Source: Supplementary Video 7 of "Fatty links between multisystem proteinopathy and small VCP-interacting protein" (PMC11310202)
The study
The authors express fluorescently tagged VCP, an ATPase mutated in multisystem proteinopathy, and its small co-factor SVIP in cultured human HEK293T cells. They test whether fatty acids attached to SVIP affect where the two proteins go and how cells fare.

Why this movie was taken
It follows live HEK293T cells transfected with the disease variant R155H-VCP-GFP, wild-type SVIP-mCherry and Cathepsin B-BFP. GFP reports mutant VCP (green), mCherry reports SVIP (red) and BFP reports cathepsin B, a lysosomal protease (presumably the blue/violet signal; the colour key is not stated). Single merged panel; overlapping signals give mixed colours. The methods describe overnight confocal imaging at 60x, 37 °C and 5% CO2 for cells with this VCP and SVIP pair. The printed clock runs from about 2 h 33 min to 16 h 33 min over 61 frames, so about 14 min per frame; what its zero refers to is not stated. Scale bar 20 µm.

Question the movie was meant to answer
What happens over time to the shape and condition of cells, and to the level and location of each marker, when mutant VCP and wild-type SVIP are expressed together?

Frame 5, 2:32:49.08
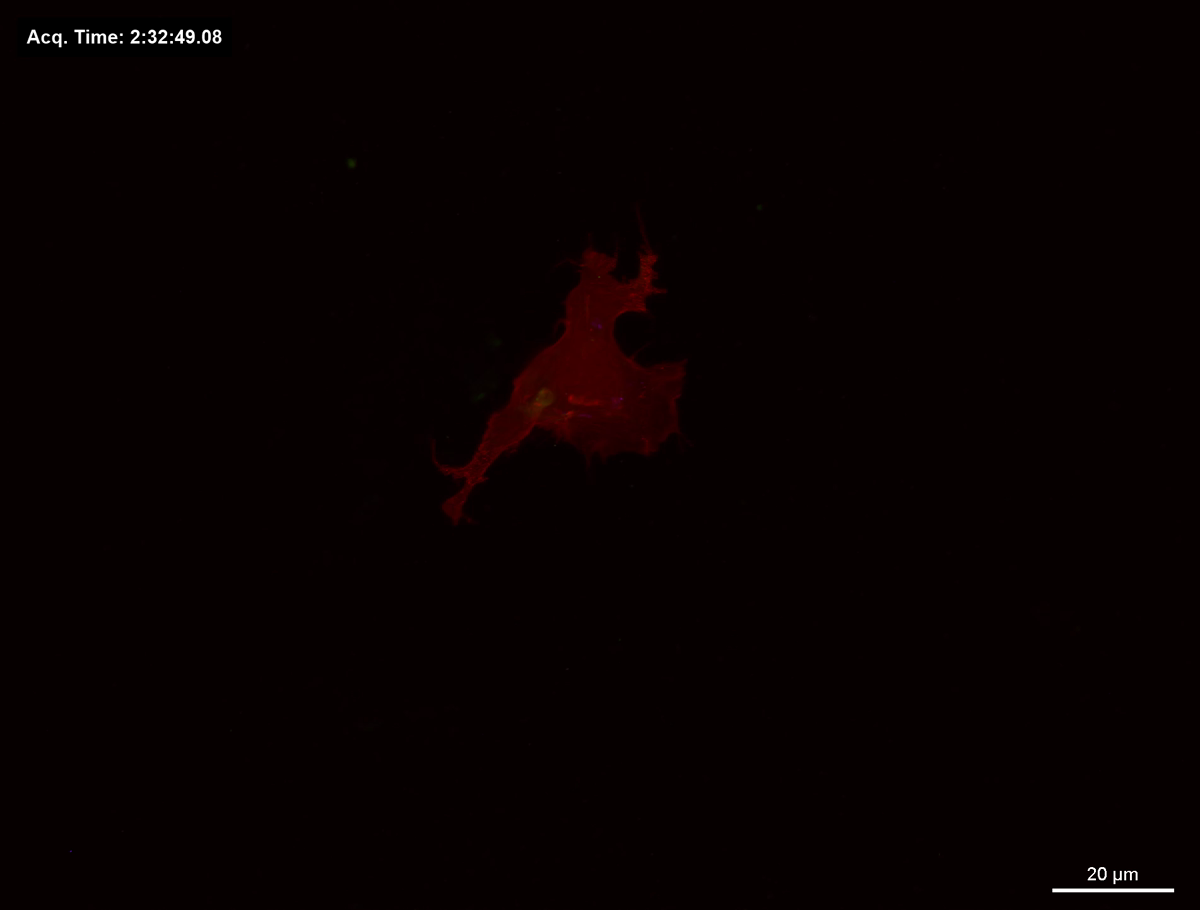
A single transfected HEK293T cell lies spread on the substrate, making SVIP well but showing little mutant VCP so far. VCP is a hexameric ATPase that uses ATP to pull ubiquitinated proteins out of membranes and complexes, feeding the proteasome and supporting autophagy and lysosome upkeep. Its co-factors decide where it works. SVIP, a small protein that binds VCP's N-terminal region, is anchored to membranes by fatty acids; in other work it restrains ER-associated degradation and moves VCP from the cytosol to the plasma membrane, foci and lysosome-related vacuoles (PMC3164199). R155H alters VCP's N-terminal region, so the movie asks whether SVIP relocates mutant VCP and how the cell fares.

SVIP-mCherry fills the cell, traces its edge and fine protrusions, and concentrates in a short central bar. The edge signal fits a lipid-anchored protein at the plasma membrane; the bar could be Golgi, or a membrane fold, since a thin SVIP line crosses the same region just before. Cathepsin B, presumably the BFP signal, marks only a few puncta, likely lysosomes, some beside that bar. VCP-GFP is faint except in a rounded body about 3 µm wide near the cell's flank, which stays inside the cell outline as the cell changes shape. It could be an early VCP accumulation or an autofluorescent inclusion; a separate, much dimmer patch lies outside the cell. The broad lamella and long extensions show a well-attached cell without obvious rounding or blebbing.

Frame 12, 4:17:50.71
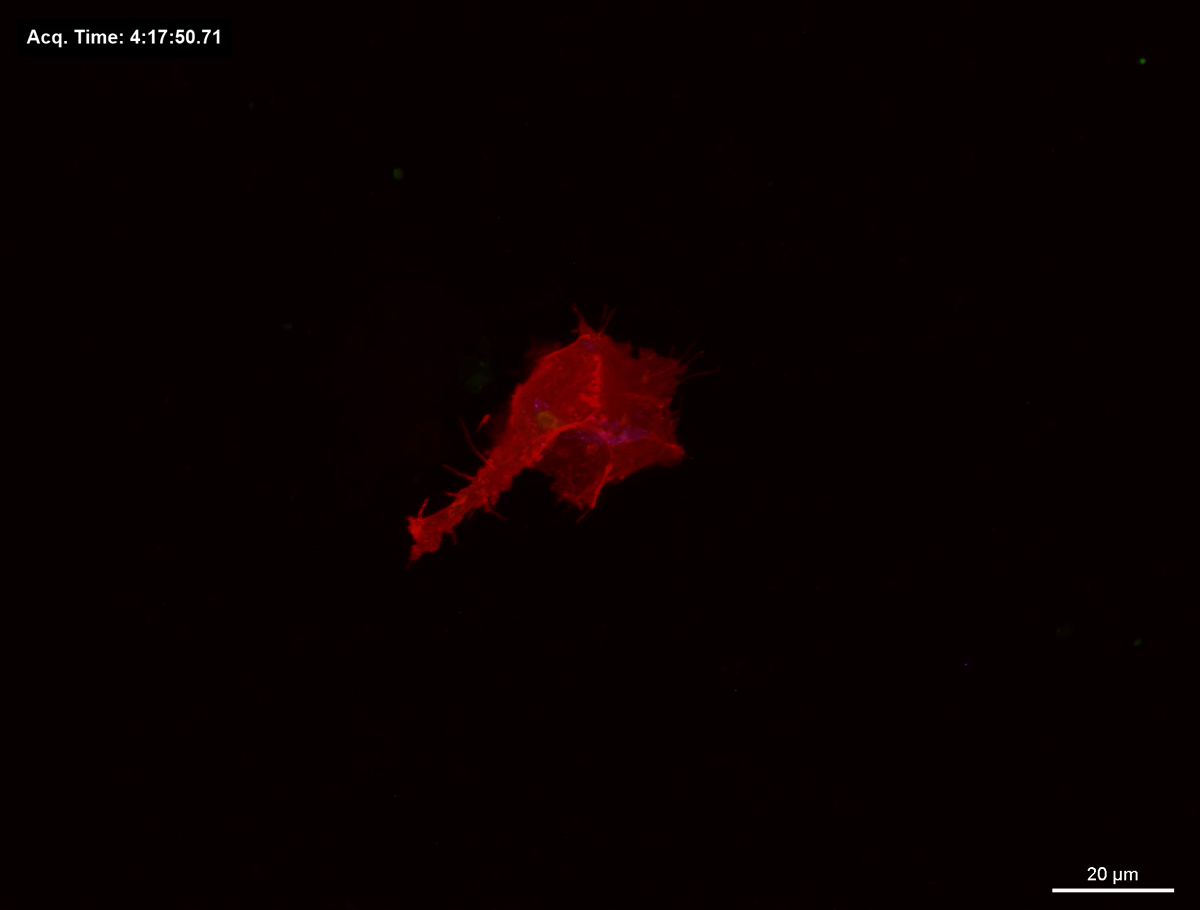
The cell keeps accumulating SVIP and cathepsin B while mutant VCP stays low. SVIP-mCherry roughly doubles over the interval, with about half the gain between 3:03 and 3:33, probably through continued synthesis and fluorophore maturation, though a focus shift could sharpen the step. It increasingly outlines the cell edge and filopodia, supporting lipid-anchored delivery to the plasma membrane. Cathepsin B signal roughly triples as puncta become more numerous and gather centrally, as expected if the reporter is filling lysosomes; this alone does not show lysosomal stress.

The cell remodels rather than declines: its upper process narrows and retracts while the opposite process lengthens, indicating active adhesion and actin turnover, without sustained rounding or blebbing. SVIP also marks long internal lines continuous with the cell margin, which suits membrane folds, or a boundary between overlapping cells, better than Golgi. The VCP-GFP body stays with the cell at unchanged size and brightness, making loose debris less likely but leaving its identity open.

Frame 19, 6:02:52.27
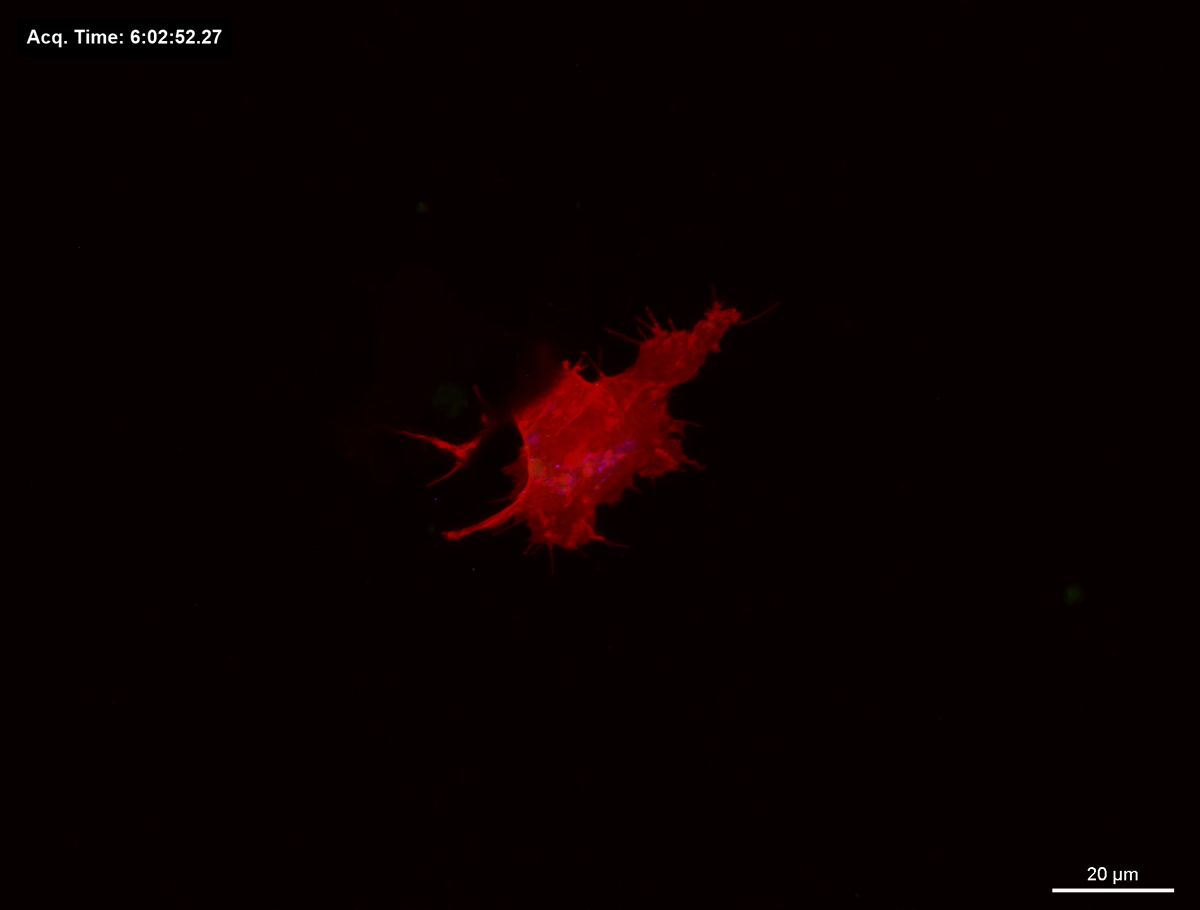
The SVIP-expressing cell repolarises: one side withdraws as the opposite side advances, the adhesion and actin turnover of a living, motile cell. The long process thins abruptly after about 4:33 and shortens, while from about 4:48 a filopodia-fringed lamella pushes out on the far side and becomes a tapered arm. By 5:18 a second short process appears on the retracting flank. It ends as a branched piece that looks separate at 6:03, either a retraction remnant or still joined through a hazy, out-of-focus bridge.

SVIP's internal lines encircle a brighter domain at 5:18 to 5:33. Within it lies one oval zone that cathepsin B puncta and faint VCP-GFP border but leave dark, probably the nucleus, so the domain looks like the thick body of one cell resting on its own thin lamella. A second overlapping cell is not excluded. The lines are less distinct at 6:03.

Cathepsin B puncta loosen from a compact cluster into a scattered central band, probably through lysosome transport along microtubules. Mutant VCP remains low. Its 3 µm body stays inside the cell beside the oval zone as the nearby edge withdraws, dimming only slightly by 6:03, and gives no sign of growth or SVIP-driven recruitment. The faint GFP patch outside the cell is a separate object. Sustained blebbing or rounding is absent.

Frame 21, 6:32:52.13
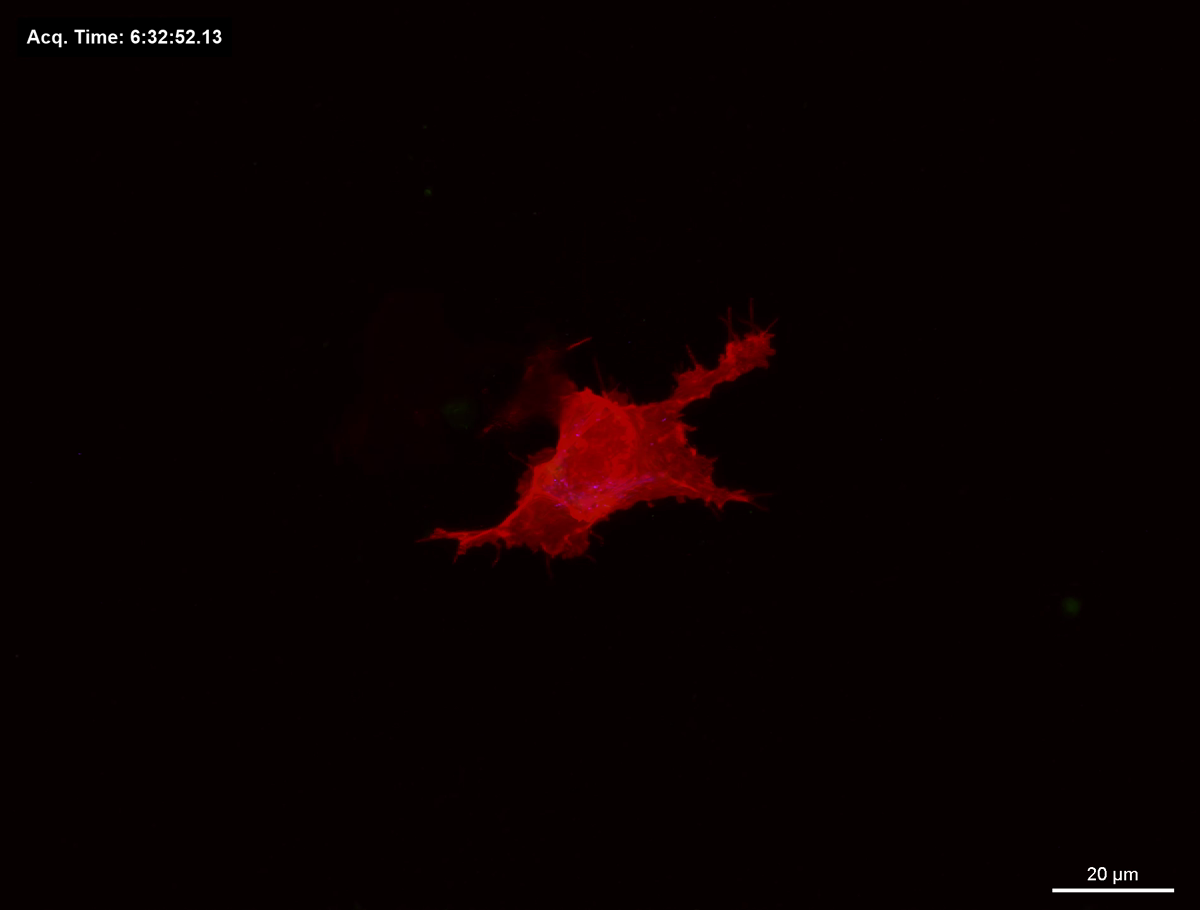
The cell is pulling itself into a stretched, multipolar shape: contractility narrows the body while actin-driven protrusion sustains the arms. The arm extended earlier thins to a beaded stalk at its base, and a new tapered process forms on the neighbouring flank by 6:33. On the opposite side, the branched piece shrinks to a knob at 6:18 and then merges with hazy SVIP-positive material beside the body, favouring retraction of a still-connected process over a shed remnant.

SVIP now outlines a rounded central domain about 13 µm across, possibly the nuclear region bounded by perinuclear membrane, while another line still separates the lower lamella, so cell overlap remains possible. Cathepsin B puncta lie in an arc beside this domain, fitting perinuclear lysosome clustering.

Mutant VCP remains weak. Its rounded body is still inside the cell, now next to the cathepsin B arc, and smaller and slightly dimmer than before; faint VCP-GFP granules lie among the puncta, too dim to show recruitment. The dim GFP patch outside the cell hardly moves as the edge withdraws from it, so it is debris or part of a dim neighbour, not VCP left behind by this cell.

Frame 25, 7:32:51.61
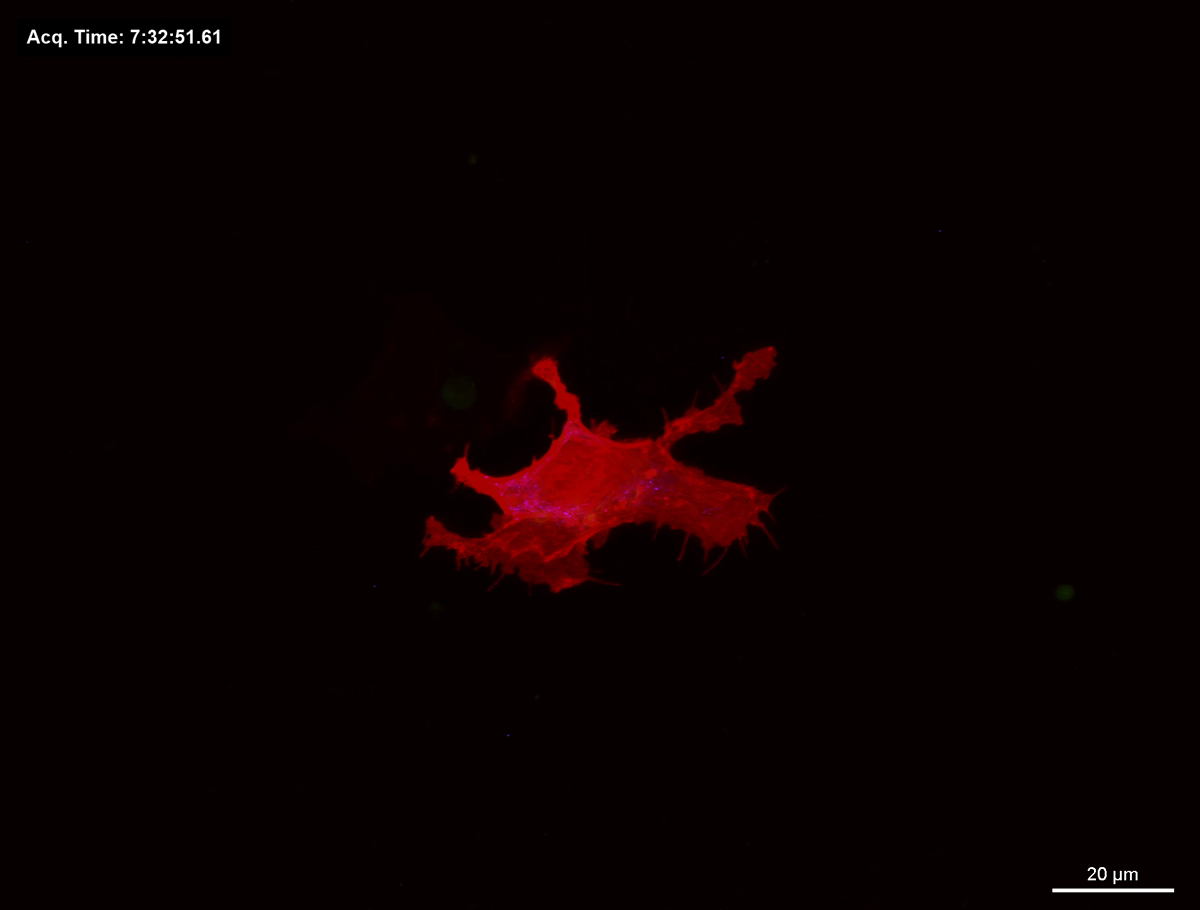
The cell body flattens and re-anchors, spreading on one side while its trailing side is drawn into tethers. The short tapered process widens from about 7:03 into a filopodia-fringed lamella, consistent with actin-driven protrusion. On the opposite flank, the hazy SVIP-positive material comes into focus as a process continuous with the body, supporting a raised or retracting extension over a shed fragment. By 7:33 it has narrowed to a knobbed stalk. A new short arm appears below it by 7:18 and lengthens, and the smooth inward-curving edges between arms suggest cortical tension held at adhesions.

SVIP stays at the margins and still delineates the lower lamella, but the rounded central outline fades, so its nuclear identity remains unproven. Cathepsin B signal nearly doubles over the hour, with puncta clustering near the new arm and others toward the lamella. This fits reporter accumulation and lysosome redistribution, though flattening could bring more into focus.

Mutant VCP shows no clear rise. The rounded body inside the cell is no longer distinct after about 6:48; a few small specks lie along the lower edge of the central domain instead, so it may have dispersed, shrunk or left the focal plane. The separate GFP patch outside the cell lies within very faint SVIP haze, so it could belong to a dim neighbour.

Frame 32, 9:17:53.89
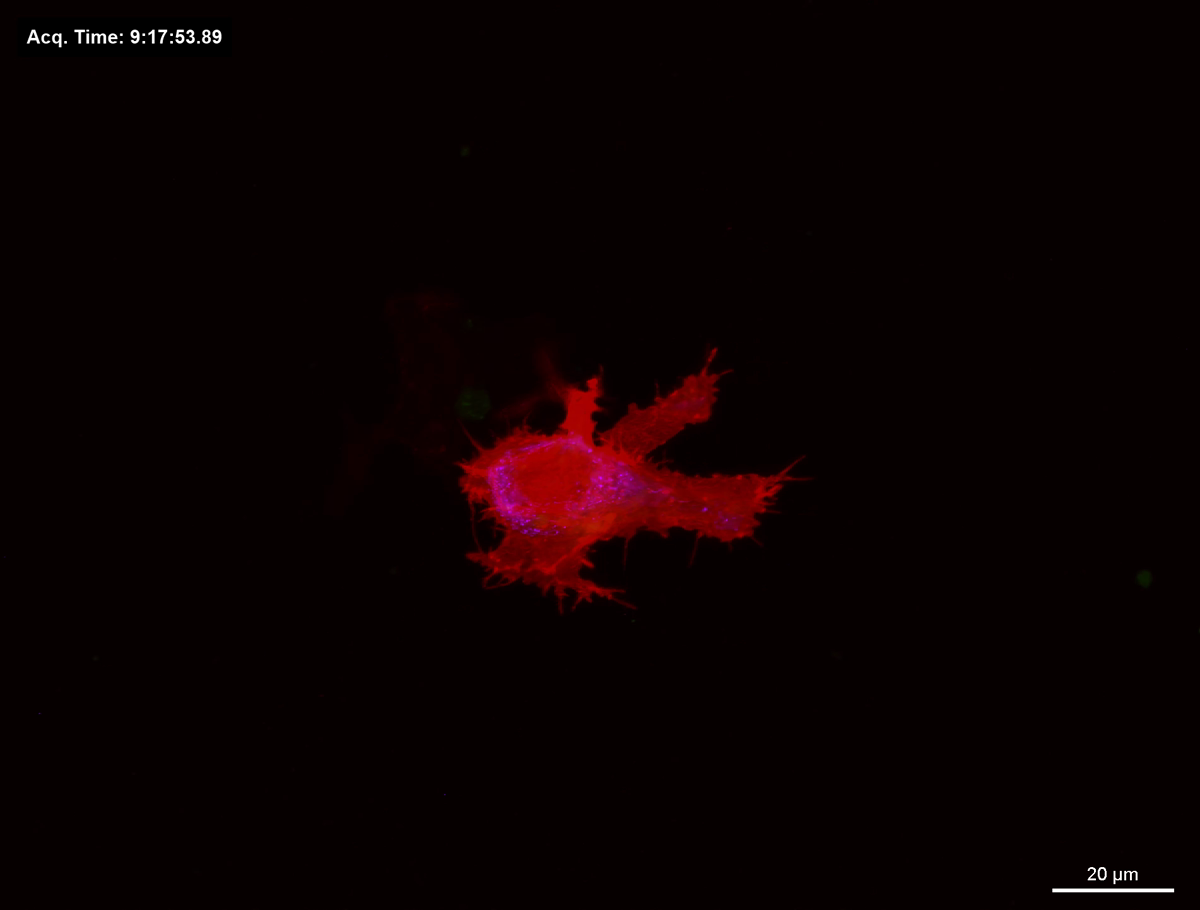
The cell draws in its trailing side and gathers its cathepsin B compartments around what is now probably the nucleus. The two short arms on that flank shorten and merge into a compact, filopodia-fringed edge, mostly by about 8:33. The far lamella becomes a blunt arm and the thin upper process broadens, so adhesion and protrusion continue as the cell swaps tethers for broader lamellae; its total footprint grows slightly.

Cathepsin B signal rises more than twofold, and from about 8:33 its puncta increasingly ring an oval domain, about 14 by 10 µm by 9:18. This fits reporter accumulation plus dynein-driven perinuclear clustering of lysosomes; a thicker cell body could also concentrate the signal, so stress is not established. A diffuse component beside the oval could be newly made enzyme in ER and Golgi, or blurred puncta.

The single nucleus-like zone favours one cell with folded lamellae over two overlapping cells. Mutant VCP is flat until about 8:33, then a faint haze begins to build at the base of the long arm by 9:03 to 9:18, with no recruitment to the cathepsin B puncta yet evident. The rounded GFP patch outside the cell stays within faint, shape-changing SVIP haze, so a dim neighbour remains possible.

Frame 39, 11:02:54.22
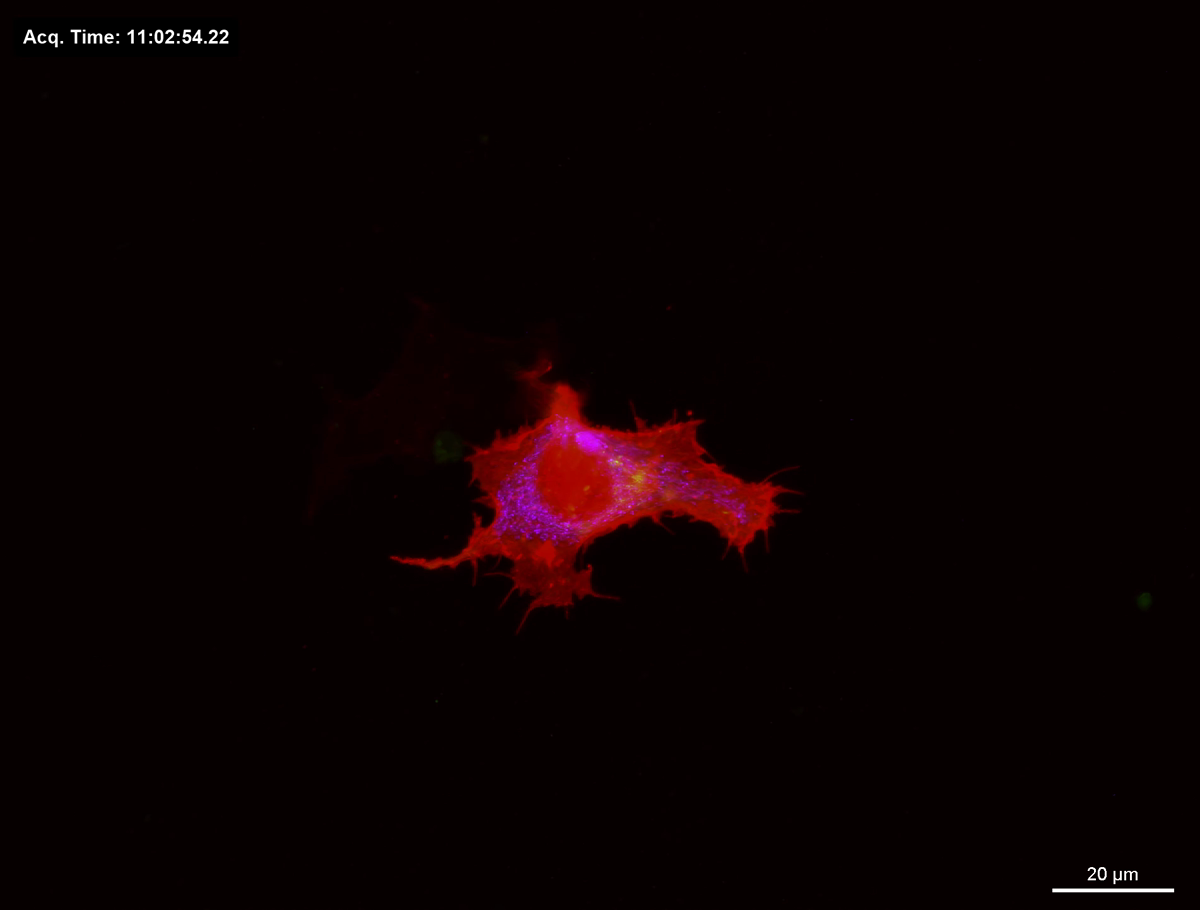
The cell now accumulates mutant VCP beside its nucleus, the first strong rise: average VCP-GFP signal more than quadruples between 9:18 and 11:03. A focus at the base of the long arm appears by 9:33, stands out by 9:48 and grows by 10:48 to 11:03 into a granular juxtanuclear patch, with a few specks over the nucleus. A separate VCP-GFP ring about 2 µm wide lies at the lower nuclear edge from 9:33, suggesting that some VCP coats a vesicle or vacuole. In HeLa cells, SVIP overexpression moves VCP to juxtanuclear vacuoles associated with lysosomal and autophagy markers, and to foci (PMC3164199), so membrane recruitment is a strong candidate beside early aggregation. The patch overlaps SVIP, but SVIP is so widespread that recruitment is unproven.

Cathepsin B roughly doubles and its puncta fill the perinuclear cytoplasm and arm, consistent with a growing reporter-filled lysosome pool. From about 10:03 a compact cathepsin B-rich body, 4 µm long by 10:48 and rich in SVIP, brightens against the nuclear edge and then slides along it away from the VCP patch. It is probably Golgi-held enzyme or clustered lysosomes.

The cell stays adherent: lamella fills the gap between two arms by 10:03, and a thin process extends from the opposite flank after 10:03. It shows no rounding or blebbing.

